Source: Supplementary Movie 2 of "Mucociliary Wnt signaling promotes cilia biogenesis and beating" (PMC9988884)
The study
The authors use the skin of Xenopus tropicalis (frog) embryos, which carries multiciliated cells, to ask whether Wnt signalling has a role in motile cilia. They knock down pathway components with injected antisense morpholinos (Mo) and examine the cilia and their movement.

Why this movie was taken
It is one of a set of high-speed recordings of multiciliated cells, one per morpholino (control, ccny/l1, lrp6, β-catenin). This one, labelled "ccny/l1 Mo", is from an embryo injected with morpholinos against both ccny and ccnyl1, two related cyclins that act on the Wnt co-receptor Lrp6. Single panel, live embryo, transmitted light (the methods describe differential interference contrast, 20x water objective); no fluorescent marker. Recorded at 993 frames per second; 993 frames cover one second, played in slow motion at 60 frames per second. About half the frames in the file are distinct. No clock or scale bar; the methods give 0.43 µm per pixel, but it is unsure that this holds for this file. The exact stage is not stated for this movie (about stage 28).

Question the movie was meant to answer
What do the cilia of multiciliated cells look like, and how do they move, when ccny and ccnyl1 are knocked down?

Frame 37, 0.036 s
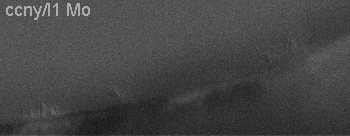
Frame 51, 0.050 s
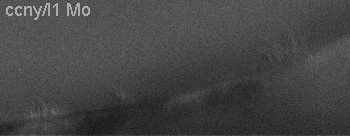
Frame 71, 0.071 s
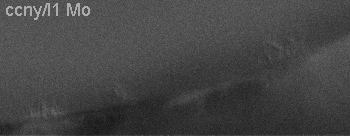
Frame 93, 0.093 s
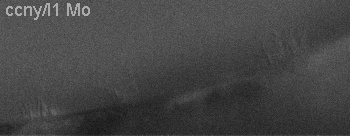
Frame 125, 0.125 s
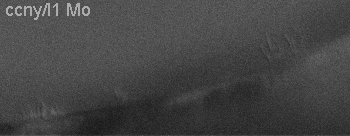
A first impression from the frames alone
Two-position cilium: it rests both steep and low, with quick transitions between. Seen: the cilium is held steep at about 0.055 to 0.110 s and 0.70 to 0.735 s, and held low at about 0.24 to 0.335 s and for more than 100 ms before 0.65 s. Drops take about 10 to 20 ms. Clear rises start near 0.165, 0.335, 0.445, 0.65, 0.785 and 0.905 s, so they are unevenly spaced by roughly 110 to 205 ms. Inference: arrests occur at both ends of the swing, so both reversals are delayed, as in a bistable switch triggered late or by noise. A single blocked recovery stroke would leave arrests at one end only. This pattern is not contained in the background, which asks only about appearance and movement.

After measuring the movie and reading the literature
One sparse cilium beats slowly and unevenly
In one frog embryo lacking two cyclins, one sparse skin cilium rose seven times in a second at uneven intervals. It slowed as it became upright, dropped back fast, and lingered clearly near an end in only a few beats, so two fixed resting positions are not shown.

What cannot be tested comes first: one cilium in one embryo was filmed for one second in one plane, there is no second ccny/l1 high-speed movie, and control tufts are too dense to follow single cilia. Cause and mechanism are therefore open.

What is seen: polar kymographs about the base of the middle cell's long cilium show seven rises in one second, starting at uneven intervals of 112-202 ms. All six rises listed by the first reader are there. The tracker has more than twice the contrast it finds on empty water.

The shape is not a flip between two rests. The cilium takes 35-88 ms from the start of a rise to the next drop and slows as it becomes steep. Three of seven drops can be followed down, about 30 degrees in 10-15 ms; in the others a static shaft captures the tracker or the low position is lost. Rises can begin quickly, so the asymmetry lies in their late part. Lingering is clear in two of seven steep phases and in one low phase, a rounded trough at 225-335 ms. The low phase before 650 ms is faint and may be out of focus. No cycle lingers clearly at both ends, and end angles vary. The bistable reading therefore lacks support; its decisive test, waiting times over many beats, cannot be run with six intervals.

Neighbouring cilia in the right-hand cell also hold and shift, though of four tracked segments only one is a clean hold, two are mixed and one shows none. That cell has 34-36% of its power below 10 Hz, against 3-8% in control, beta-catenin and buffer tufts. Two findings weaken this: the nearly still left tuft also peaks at 7 Hz, and drifting objects in the lrp6 movie give high low-frequency power. The lrp6 movie mostly shows fast short flutter, with one possible slow event.

The paper states that ccny/l1 knockdown strongly reduces beating, but the cited panels plot gliding, and beat frequency is plotted only for Wnt treatment. Supplementary figure pages were not seen. Pauses after each stroke are standard terms in dyskinesia work (PMC3562218), reversals are where flagella are noisiest (PMC7616081), and fast-slow asymmetry is normal (PMC6197291). The most likely account, about 60%, is ordinary slow, irregular beating of a sparse defective cilium: a new case of a known kind, of low to modest interest.

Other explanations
1. Bistable switch with late or random triggering (first reader): about 10%. For: 3 clear lingering phases, uneven intervals, fast drops. Against: 0 of 7 cycles with clear lingering at both ends, decelerating rises, rounded trough, variable end angles. Tests needed: two-peak angle distribution (uninformative here, since any oscillation turning at two ends gives two peaks and the middle bins contain the static shaft) and waiting-time law (cannot be run with 6 intervals).
2. Out-of-plane motion or defocus as the main cause of apparent low rests: about 15%. For: 500-650 ms is poorly seen. Against: 225-335 ms is followed continuously at 23-26 px. Cannot be tested in one plane.
3. Passive pushing, or friction against the static shaft in its path: about 8%. Against: repeated asymmetry. Not testable here.
4. Tracking or noise artefact: about 3%. Water null less than half the contrast; arcs visible by eye.
Remaining 4% unassigned. Embryo health or compression rather than knockdown is a cause that cannot be separated from any of these.

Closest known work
Nearest opened: PMC3562218: single-cilium high-speed measurement in primary ciliary dyskinesia, with pause after the power stroke and pause after recovery as separate terms; all beat parameters differ between PCD and non-PCD. Same: altered beats with pauses at either end as a measured category. Differs: human nasal cilia, dynein-arm defects. Left as new: only that one cilium in a ccny/ccnyl1 morphant frog embryo beats this way.
PMC7616081 (passages): Chlamydomonas interbeat intervals fluctuate and waveform noise peaks at stroke transitions. Same: variability at reversals. Differs: alga, no long holds in passages read.
PMC6197291 (passages): cilia beat with a fast effective and slow recovery stroke; isolated tracheal cilia keep asymmetric beating. Same: asymmetry. Differs: stable.
PMC6208767 (passages): Tetrahymena FAP43/44 and I1-dynein mutants have reduced strokes and unequal cilia; no pauses in passages read.
PMC12755065 (passages): Xenopus lrrc56 loss affects outer dynein arms; no comparable trace in passages read.
PMC4549061 (search abstract only, not opened): Ccnyl1-/- mouse sperm have impaired motility.

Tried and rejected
Angle histogram as a test of two states (uninformative, static shaft contaminates). Inner-radius and shifted-pivot tracks (events lost). Skipped-beat test: drop intervals 80-126 ms plus 189 and 247 ms hint at doubles, but n=6 and the 247 ms gap has an unseen stretch. Left tuft as comparator: little motion, yet also a 7 Hz peak. Right-cell track at 320-420 ms: no hold recovered. lrp6 lines at (45-85,72-92) and (170-205,8-30): drifting bright objects with 57% and 25% power below 10 Hz, so low-frequency power alone does not prove slow beating. Control tufts: too dense for single cilia; one near-static wobbling trace is seen in control Mo.

